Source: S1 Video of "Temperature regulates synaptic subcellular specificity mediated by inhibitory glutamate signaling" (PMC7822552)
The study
The authors ask whether cultivation temperature and neurotransmission affect where the AIY interneurons, a pair of head neurons in the thermotaxis circuit, place their presynaptic sites along the neurite.

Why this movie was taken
To compare AIY calcium signals in living worms with and without extra EAT-4, the vesicular glutamate transporter, in the ASH sensory neurons. Left panel: wild type (WT). Right panel: Psra-6::EAT-4 transgenic, overexpressing EAT-4 in ASH. Green is GCaMP6s (Pmod-1::GCaMP; brighter when calcium rises); red is mCherry (Pttx-3::mCherry), an AIY marker used as the reference for a GCaMP/mCherry ratio. The dashed outline is the measured region, part of the AIY neurite (zones 1 and 2). Day 1 adult hermaphrodites were immobilised with microbeads on agarose pads and imaged by spinning-disc confocal with a 60x objective; no stimulus is described. Signals were collected at 2 Hz; the printed clock runs from 0 to about 60 s (last field apparently video frames). No scale bar.

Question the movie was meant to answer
How does calcium in the AIY neurite behave over one minute in each genotype, and does it differ between them?

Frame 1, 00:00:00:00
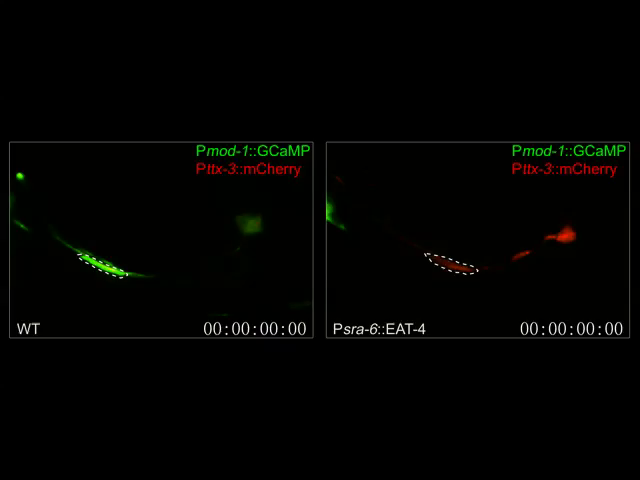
The AIY interneurons collect input from sensory neurons, including the thermosensor AFD, and release acetylcholine from presynaptic sites along a single neurite. In wild-type worms studied elsewhere, zone 1, nearest the soma, is largely free of presynaptic sites, zone 2 is packed with them, and zone 3 continues into the nerve ring. AIY calcium signals are typically stronger in the neurite than in the soma, so the outlined stretch is a sensible place to read activity. EAT-4 loads glutamate into vesicles, so extra EAT-4 should increase what ASH releases. From other work, glutamate can inhibit AIY through the chloride channel GLC-3; ASH's influence here could be direct or pass through other neurons.

At the start, the wild-type neurite probably holds high calcium: GCaMP is bright along the outlined segment and outweighs mCherry, while the soma is dim. In the EAT-4 worm, mCherry marks the soma and parts of the neurite but little GCaMP shows in the outline, consistent with low calcium. The mCherry levels also differ between the worms, so reporter expression or focus may contribute. Pmod-1 is active in other neurons, which could explain the GCaMP-only structures toward the nerve ring. One frame cannot separate a brief transient from a sustained level.

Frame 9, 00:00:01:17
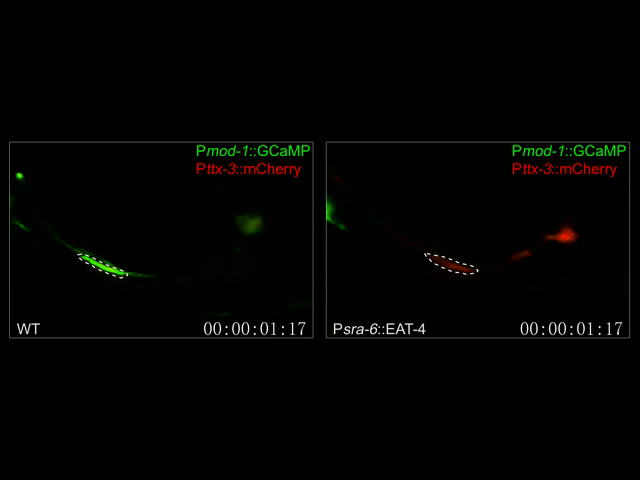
Neither AIY neurite clearly changes state over these first one to two seconds. In the wild-type worm, calcium in the outlined segment probably stays high: GCaMP remains bright along its whole length, without a travelling wave or a sharp fall. The thinner process leading toward the nerve ring loses over a third of its GCaMP, but its mCherry falls at least as much, so focus is a likelier cause than a calcium decline. The soma remains much dimmer than the neurite, consistent with a signal concentrated near the presynaptic region.

In the EAT-4 worm, the outlined neurite shows mCherry but still no obvious GCaMP rise, so the initial difference was not a single-frame accident. The mCherry stretch between soma and outline dims a little; calcium does not drive mCherry, so this is probably focus or bleaching.

This short steadiness does not prove sustained activity in wild type. GCaMP6s decays slowly, over about a second or more, so a recent transient could still be lingering.

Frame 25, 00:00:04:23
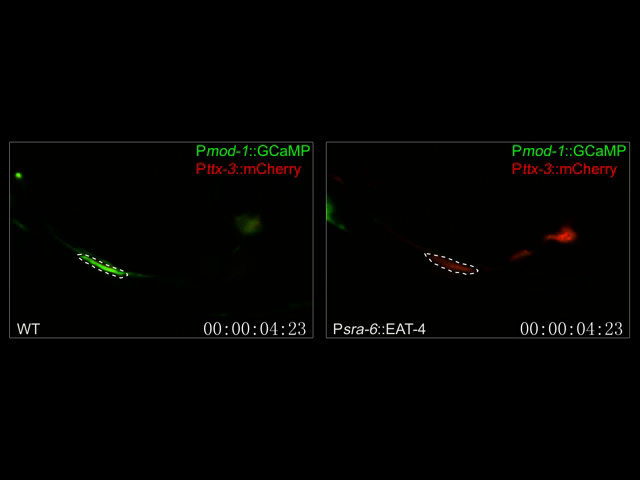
The wild-type AIY neurite keeps a strong calcium signal through nearly five seconds. GCaMP along the outlined segment fades gradually by about a fifth to a third, without a wave or sharp drop, but mCherry fades by about the same fraction, so the GCaMP/mCherry ratio stays nearly flat. Bleaching or a slight focus shift therefore explains this loss better than a fall in calcium. A GCaMP-only structure nearer the nerve ring loses more than half its signal over the same seconds, which could be bleaching, focus or falling calcium in another neuron.

This persistence weakens the earlier idea that GCaMP6s was only reporting the tail of a brief transient, which should have faded more by now. A sustained raised calcium level fits better, and many C. elegans neurons are known to signal in a graded way, though high resting GCaMP fluorescence is still possible.

In the EAT-4 worm, the outlined neurite shows no GCaMP rise while mCherry stays visible, consistent with low AIY calcium but not yet evidence of glutamate inhibition.

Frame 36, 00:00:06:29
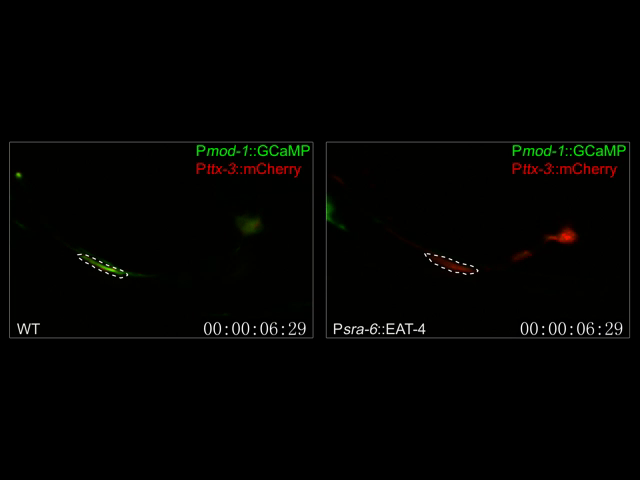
Calcium in the wild-type AIY neurite is now falling, the first clear change of state in this recording. GCaMP stays bright until just before six seconds, then drops within about one second, while mCherry persists and becomes more visible in the outline. That falling ratio and abrupt onset argue against bleaching or focus loss alone. The decline is most obvious in the half farther from the soma, while the nearer part keeps more signal; at 2 Hz this need not mean a travelling wave.

Calcium entry has probably decreased, allowing pumps and buffers to clear it. GCaMP6s unbinds calcium slowly, so calcium itself may have fallen faster. The soma barely changes, suggesting a largely neurite-restricted signal. The bright spot toward the nerve ring also dims and now shows some mCherry, so it may be AIY's distal neurite rather than another neuron, as I suggested earlier.

The EAT-4 worm's neurite still shows no GCaMP rise.

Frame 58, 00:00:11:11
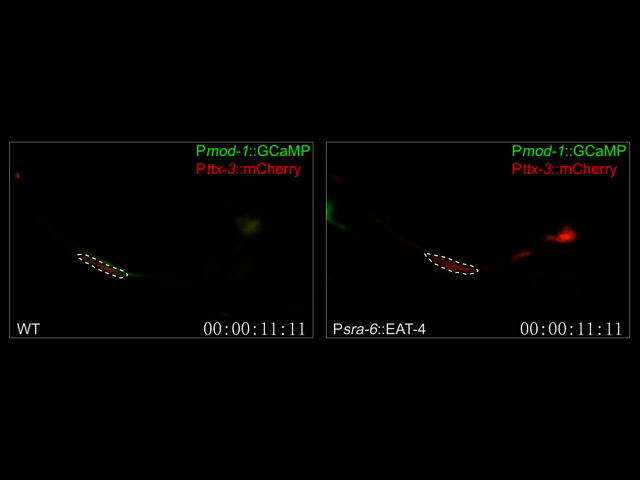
Calcium in the wild-type AIY neurite keeps falling and settles near a low level, ending the high-calcium episode that was under way when recording began. GCaMP fades progressively until about nine to ten seconds, then changes little, while mCherry persists and now dominates the outline. The whole decline takes about three to four seconds, probably longer than GCaMP6s unbinding alone would need, so calcium itself probably drained gradually as entry waned and pumps cleared it. This argues against high resting GCaMP fluorescence as the explanation for the bright start.

The distal spot toward the nerve ring loses GCaMP over the same period and is left mostly with mCherry, strengthening its identity as AIY and suggesting that calcium falls together along the neurite. A thin GCaMP strand beside the outline and toward the soma persists with little mCherry; it may belong to another Pmod-1-expressing neuron, so the earlier soma-side difference may not be an AIY gradient.

The EAT-4 neurite stays low. Wild type now resembles it, so any genotype difference may lie in how often or how long AIY enters the high state.

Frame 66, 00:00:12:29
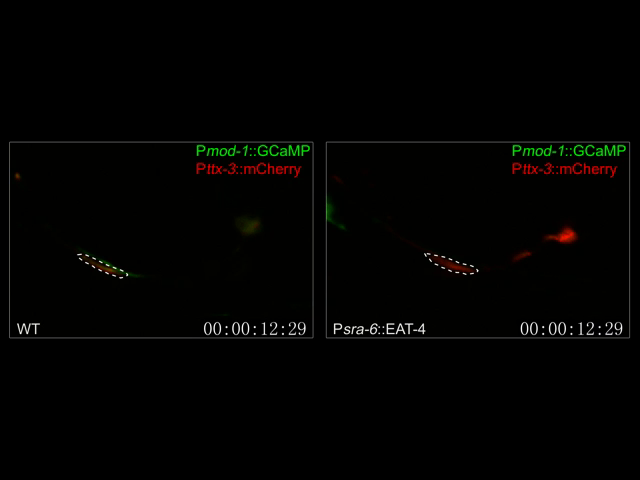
Neither AIY neurite makes a large change of state over these one and a half seconds. Calcium in the wild-type neurite has settled at a low level, with mCherry still dominating the outline, and calcium entry and clearance are probably near balance again. In the last half-second GCaMP in the outline creeps up by about a quarter without any rise in mCherry, while the distal spot hardly changes; this could be a little renewed calcium entry, though it is close to ordinary flicker. The soma's GCaMP keeps sinking while its mCherry barely changes, so some GCaMP-specific bleaching probably runs alongside the calcium signal.

The GCaMP strand along the neurite's edge and toward the soma stays steady, which still fits a separate Pmod-1-expressing neuron, although a residual AIY signal is not excluded.

In the EAT-4 worm, the neurite shows no GCaMP rise. The mCherry near its soma brightens briefly and fades back, which is probably slight focus drift rather than neuronal activity. My earlier remark that wild type now resembles this worm was too strong: both look low, but the wild-type outline keeps a little more GCaMP relative to mCherry, and differing reporter levels could account for that.

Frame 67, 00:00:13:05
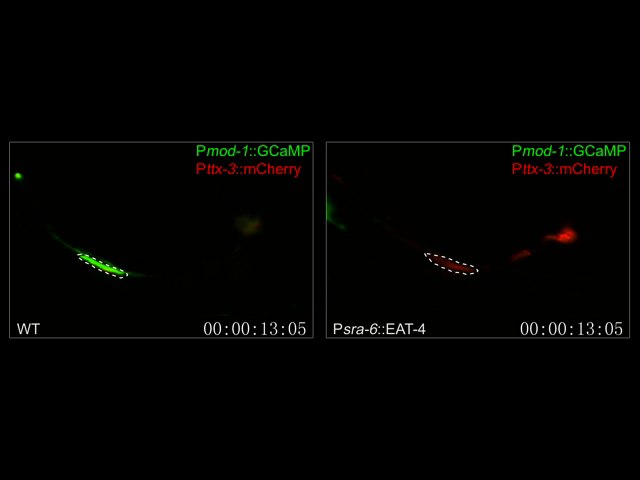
The wild-type AIY neurite abruptly re-enters the high-calcium state, with no described stimulus. GCaMP jumps along the whole outlined segment, the thin process beyond it and the distal spot, all within about 0.2 s on the clock, effectively one step at 2 Hz sampling. Depolarisation probably spread along the neurite and opened voltage-gated calcium channels at many sites, since calcium diffusing from one point would be too slow; the origin cannot be resolved. This rise is far faster than the earlier three-to-four-second decline, as expected if entry switches on quickly and clearance is slow.

The recovery shows that bleaching did not cause the earlier fall. The distal spot rises with the outline, further supporting its identity as AIY, while the strand alongside stays dim, strengthening the case for a separate neuron. The soma barely responds, so the signal remains largely neurite-restricted.

The EAT-4 worm's neurite shows no matching rise. Wild-type AIY therefore switches repeatedly, but one worm per genotype cannot establish a difference.

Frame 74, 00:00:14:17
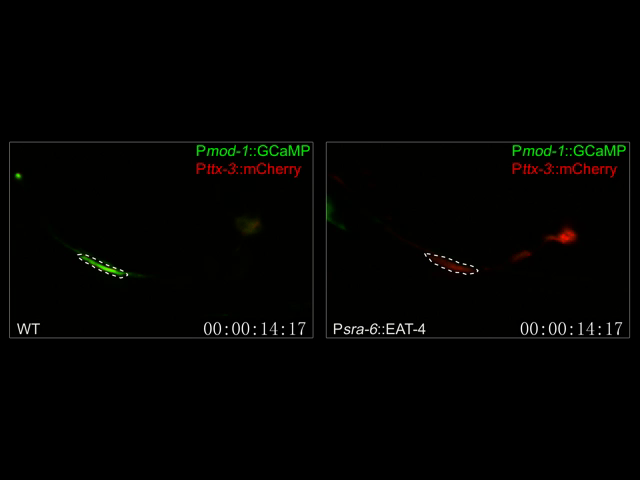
The second calcium rise in the wild-type AIY neurite is already subsiding little more than a second after it began. GCaMP stays near its peak for about 0.8 s, then dims steadily along the outlined segment as mCherry begins to show through; the thin process beyond it loses about half its signal, and the distal spot about a third. Calcium entry was therefore probably brief, with clearance now dominating, whereas the first episode held high for at least six seconds. Because GCaMP6s releases calcium slowly, part of this early decay may be the sensor lagging behind a faster fall.

The half of the outline farther from the soma again loses signal sooner, as in the first decline. This repeat makes a real regional difference in entry or clearance more plausible, though display saturation near the peak and the overlapping neighbouring strand could both flatter the soma side.

The EAT-4 neurite remains without a GCaMP rise.

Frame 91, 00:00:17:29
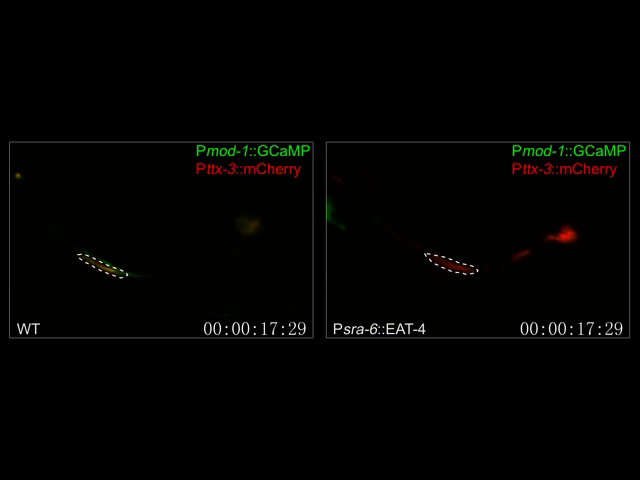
Calcium in the wild-type AIY neurite drains most of the way back toward its low level, in a second, much shorter episode. GCaMP in the outline halves about 1.2 s after leaving its peak, then falls more slowly, and by the end has lost roughly four fifths of its rise, with mCherry about equal to it. The thin process beyond almost disappears, and the distal spot shifts to a GCaMP-mCherry mix. The neuron has probably stopped admitting extra calcium, and clearance slows as the excess runs out. The pace resembles the first decline although that high state lasted far longer, so pumps and buffers, together with slow unbinding from GCaMP6s, probably set it rather than the duration of entry.

mCherry is also brighter in the half nearer the soma, so the slower loss I described there may partly reflect a thicker or better-focused neurite rather than slower clearance. The neighbouring GCaMP strand along the outline's edge does not follow this episode, further evidence that it is not AIY.

The EAT-4 neurite still shows no GCaMP rise, now through two wild-type episodes.

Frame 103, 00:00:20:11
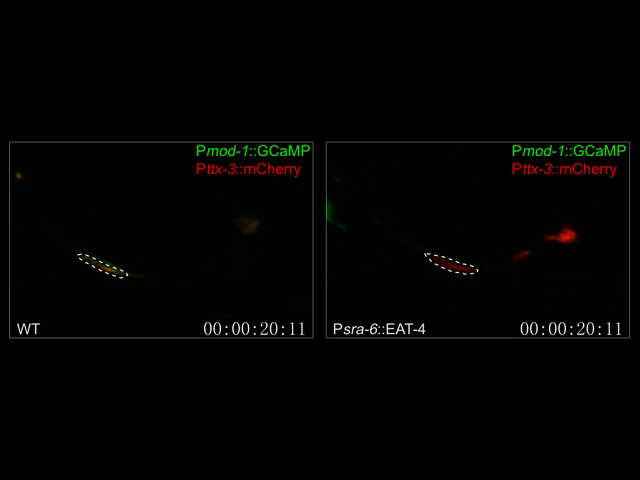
Calcium in the wild-type AIY neurite finishes clearing and then, at the very end, begins to rise again. Within the outline GCaMP loses about half of what remained over the first two seconds, reaching roughly the plateau seen after the first episode, with mCherry dominant; entry and extrusion are probably near balance, and AIY seems to have a reproducible resting level. The distal spot also loses GCaMP and is left mostly with mCherry. In the last sample GCaMP in the outline climbs by more than half, the distal spot brightens by about a third, and mCherry does not follow. This small rise looks like the start of renewed calcium entry, although a single sample cannot exclude flicker.

In the EAT-4 worm, the neurite shows no GCaMP rise, and the slight mCherry flicker near its soma probably reflects focus. With wild type mostly quiet too, this interval adds little to the genotype comparison.

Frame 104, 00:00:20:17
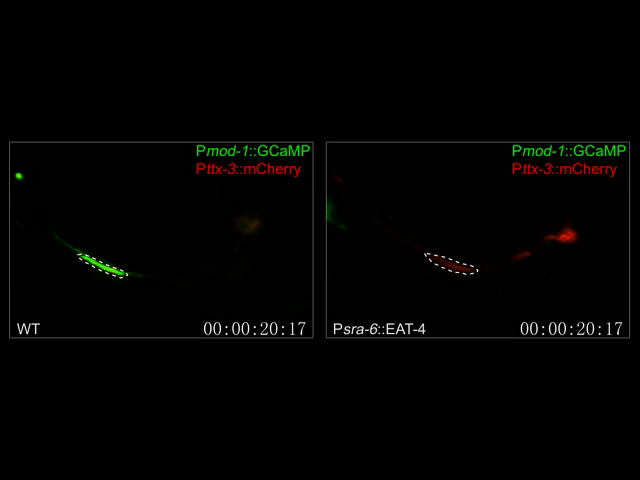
The wild-type AIY neurite switches back to high calcium for the third time in this recording, about seven seconds after the second onset. After the small rise half a second earlier, GCaMP jumps along the outlined segment, the thin process beyond it and the distal spot, while the soma barely changes. The whole rise therefore spans one to two 2 Hz samples. Calcium channels have probably opened together again along a depolarised neurite, perhaps once a small initial entry passed threshold; a trigger could come from synaptic input or from AIY's own excitability, which this movie cannot separate.

The GCaMP/mCherry ratio reaches almost the same peak as before, suggesting switch-like entry into the active state, though display saturation could hide amplitude differences. The strand alongside again fails to brighten, supporting a separate neuron.

The EAT-4 neurite stays low, consistent with less frequent AIY activation, but its weak GCaMP signal leaves reporter level as an alternative.

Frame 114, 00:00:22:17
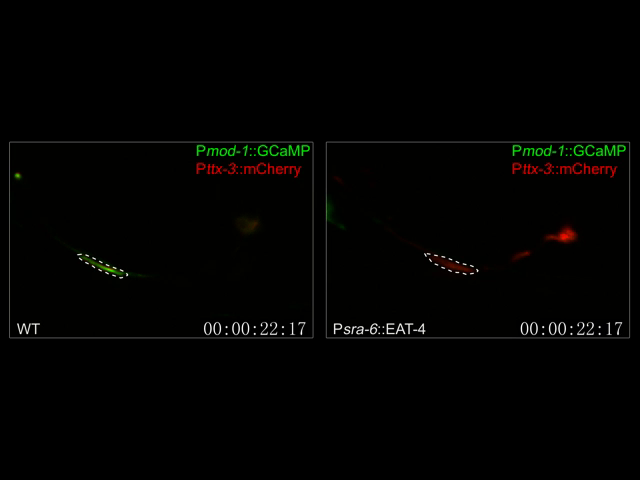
The third calcium episode in wild-type AIY is brief like the second: calcium in the neurite holds near its peak for about half a second, then falls. By two seconds GCaMP in the outline has dropped to roughly a third of its peak and mCherry shows through, but the low level is not yet reached. The fall is continuous, with no pause or second rise, as expected if entry stops once and stays off. Two short episodes of similar course suggest that AIY can end calcium entry soon after starting it, perhaps through channel inactivation or repolarising potassium currents; the long first episode remains unexplained.

The half farther from the soma again dims soonest, to about a quarter of its peak, against a third at the still more distal spot and two fifths nearer the soma. Calcium loss therefore does not simply proceed inward from the tip, though local thickness, focus and display saturation could contribute to these differences.

The EAT-4 neurite still shows no GCaMP rise.

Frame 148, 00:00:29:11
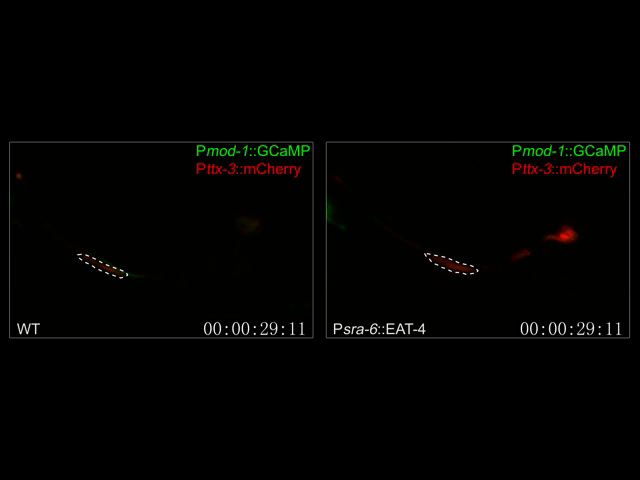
Calcium in the wild-type AIY neurite drains back to its low level, ending the third episode. GCaMP in the outline falls most over the first two seconds, then creeps down until about 27 seconds and changes little afterwards, leaving mCherry dominant. This fast-then-slow course resembles the second decline, as expected if entry stays off and pumps remove a shrinking excess, and no rebound of any size appears.

The distal spot passes from GCaMP-rich to mostly mCherry over roughly the same period, finishing at most slightly later than the outline, so evidence for slower clearance there stays weak. The soma dims in both GCaMP and mCherry at about 26 seconds, which points to focus rather than calcium, and the neighbouring strand keeps fading gradually, probably through bleaching.

The quiet spell already outlasts the roughly seven-second gap between the last two onsets, which argues against a strictly periodic rhythm. The EAT-4 neurite still shows no GCaMP rise.

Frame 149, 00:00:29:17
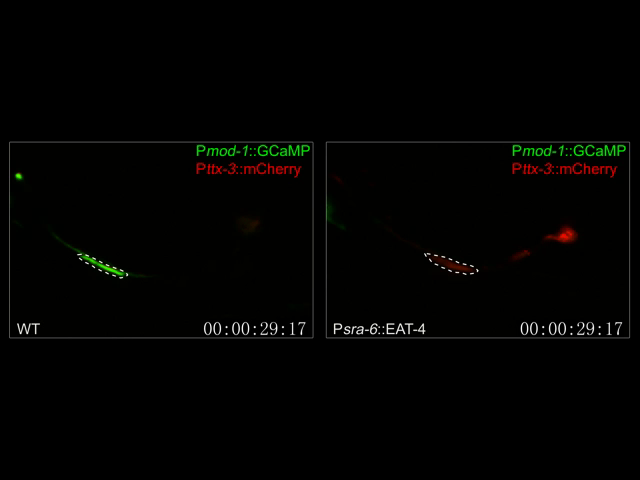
The wild-type AIY neurite enters its fourth high-calcium episode, nine seconds after the third began. GCaMP jumps within one 2 Hz sample, along the outlined segment, the thin process beyond and the distal spot together, while the soma hardly changes. GCaMP in the outline peaks about a fifth lower than before, but mCherry has faded too and the ratio matches earlier peaks, so the calcium rise is probably of similar size and the reporters dimmer. Channels along the neurite have probably opened together again as it depolarised, whether driven by synaptic input or by AIY itself.

A GCaMP-only structure nearer the nerve ring also starts to brighten slightly before this onset, but gradually, as another Pmod-1-expressing neuron with its own slower activity might.

The gaps between onsets, about seven and then nine seconds, are unequal but not very different, so a loose rhythm remains possible. All three onsets seen so far start after calcium has returned close to its plateau. Slow recovery of channels, or a calcium-dependent brake on excitability, could impose such a pause, although three events could show this by chance.

The EAT-4 neurite again shows no GCaMP rise, through four wild-type episodes.

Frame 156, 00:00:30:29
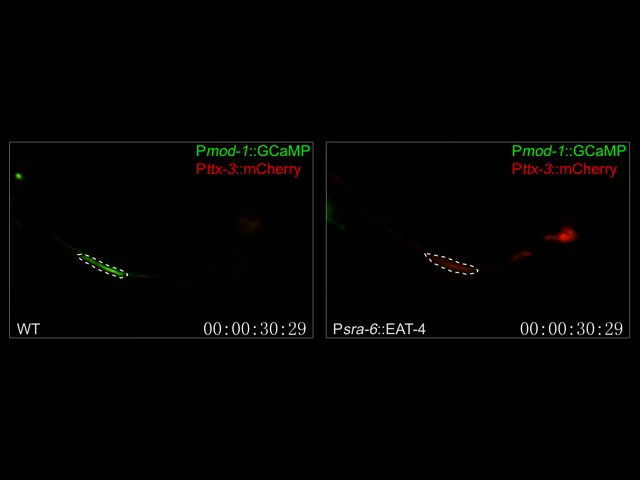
Calcium in the wild-type AIY neurite is already draining from the fourth episode, so entry has probably ended within a second of starting. GCaMP in the outline stays near its peak for about half a second, then falls in steady steps, with mCherry just showing through. The low level has not been reached, and GCaMP6s unbinding may hide a faster calcium fall.

The thin process fades by nearly half, as does the half of the outline farther from the soma, while the nearer half and the distal spot each lose between a quarter and a third. Its recurrence makes this pattern unlikely to be chance, though neurite thickness, focus and the neighbouring strand remain alternatives to regional calcium handling. The GCaMP-only structure nearer the nerve ring keeps brightening while AIY falls, which marks it as a different neuron.

Three brief episodes in a row suggest that AIY's active state usually limits itself, leaving the long first one as the exception. One guess is that the onset of blue excitation light, which worms can sense, prolonged it.

The EAT-4 neurite still shows no GCaMP rise.

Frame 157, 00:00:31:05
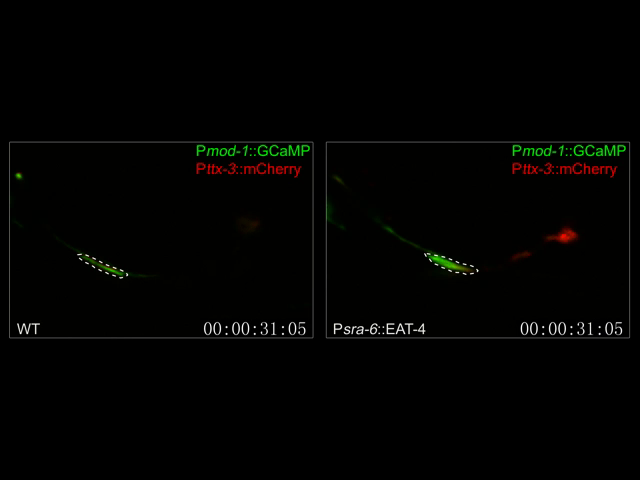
The AIY neurite in the EAT-4 worm abruptly enters a high-calcium state, its first in this recording, after some 31 quiet seconds. Within one 2 Hz sample, GCaMP overtakes mCherry in the outline and lights the thin process beyond and the distal spot, while the soma stays mCherry-only. Channels along the neurite have probably opened together on depolarisation, as in wild type. Extra EAT-4 in ASH therefore does not abolish AIY excitability, though glutamate could still make activation rarer.

The response also shows that this worm's GCaMP is functional and bright enough to report a rise, so low reporter level, which I had kept as an alternative, no longer explains the earlier silence well. The rise is strongest in the half farther from the soma, and the soma-side end stays mostly mCherry; this would fit calcium entry concentrated near presynaptic zone 2.

Calcium in the wild-type neurite continues to drain from its fourth episode, with mCherry showing through more.

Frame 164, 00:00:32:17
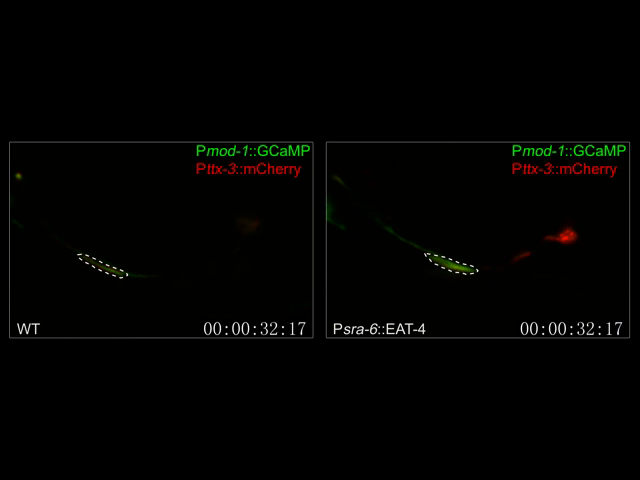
Calcium in the EAT-4 worm's AIY neurite is already falling from its first episode, so this neuron, like the wild-type one, probably stops admitting calcium soon after it starts. GCaMP holds near its peak for under half a second, drops in the half farther from the soma, then fades more gradually as mCherry shows through; the thin process beyond dims more slowly. It is still above its earlier silent level. This resembles the wild-type course so far, suggesting that extra EAT-4 leaves AIY's shut-off and clearance largely intact.

As the far half dims, GCaMP becomes stronger at the soma-side end. Calcium may be spreading or entering there later, but the mCherry process toward the soma changes shape at the same moment, so slight movement or focus drift could explain it. My suggestion that entry is concentrated near zone 2 is therefore weaker.

The wild-type neurite keeps draining, and its distal spot turns to a GCaMP-mCherry mix.

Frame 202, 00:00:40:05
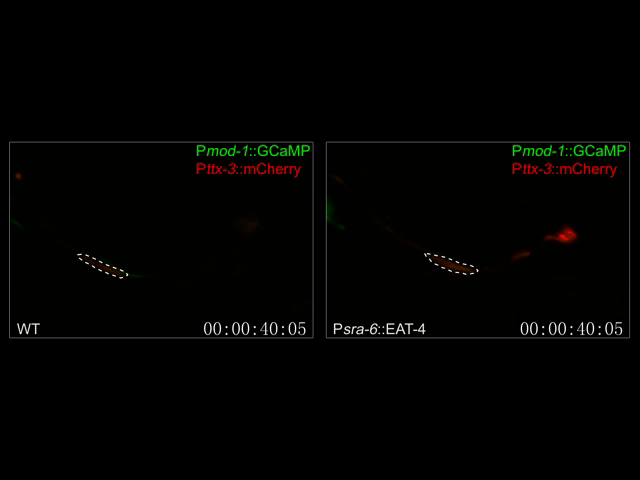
Calcium in the EAT-4 worm's AIY neurite drains back most of the way toward its earlier silent level. GCaMP fades gradually along the outline, falling below mCherry at about 35 to 36 seconds and nearing a low level by 40, although a little excess remains; the thin process beyond and its distal end lose most of their GCaMP too. mCherry in the soma persists, and GCaMP structures near the nerve ring dim only slightly, so bleaching or focus cannot explain most of the fall.

GCaMP in the outline takes over two seconds to halve and about eight to fall to a tenth of its rise, against about 1.2-1.6 and four seconds in the wild-type episodes, so my suggestion that clearance is largely intact now looks less secure. Because this comparison uses fractions of each peak, different reporter brightness alone does not readily explain it. Slower extrusion, lingering weak entry or a larger calcium load are possible, but this is one event.

The wild-type neurite nears its plateau by about 35 seconds and stays quiet. Nearly eleven seconds have now passed since its fourth onset, longer than the two earlier gaps, which further weakens a regular rhythm.

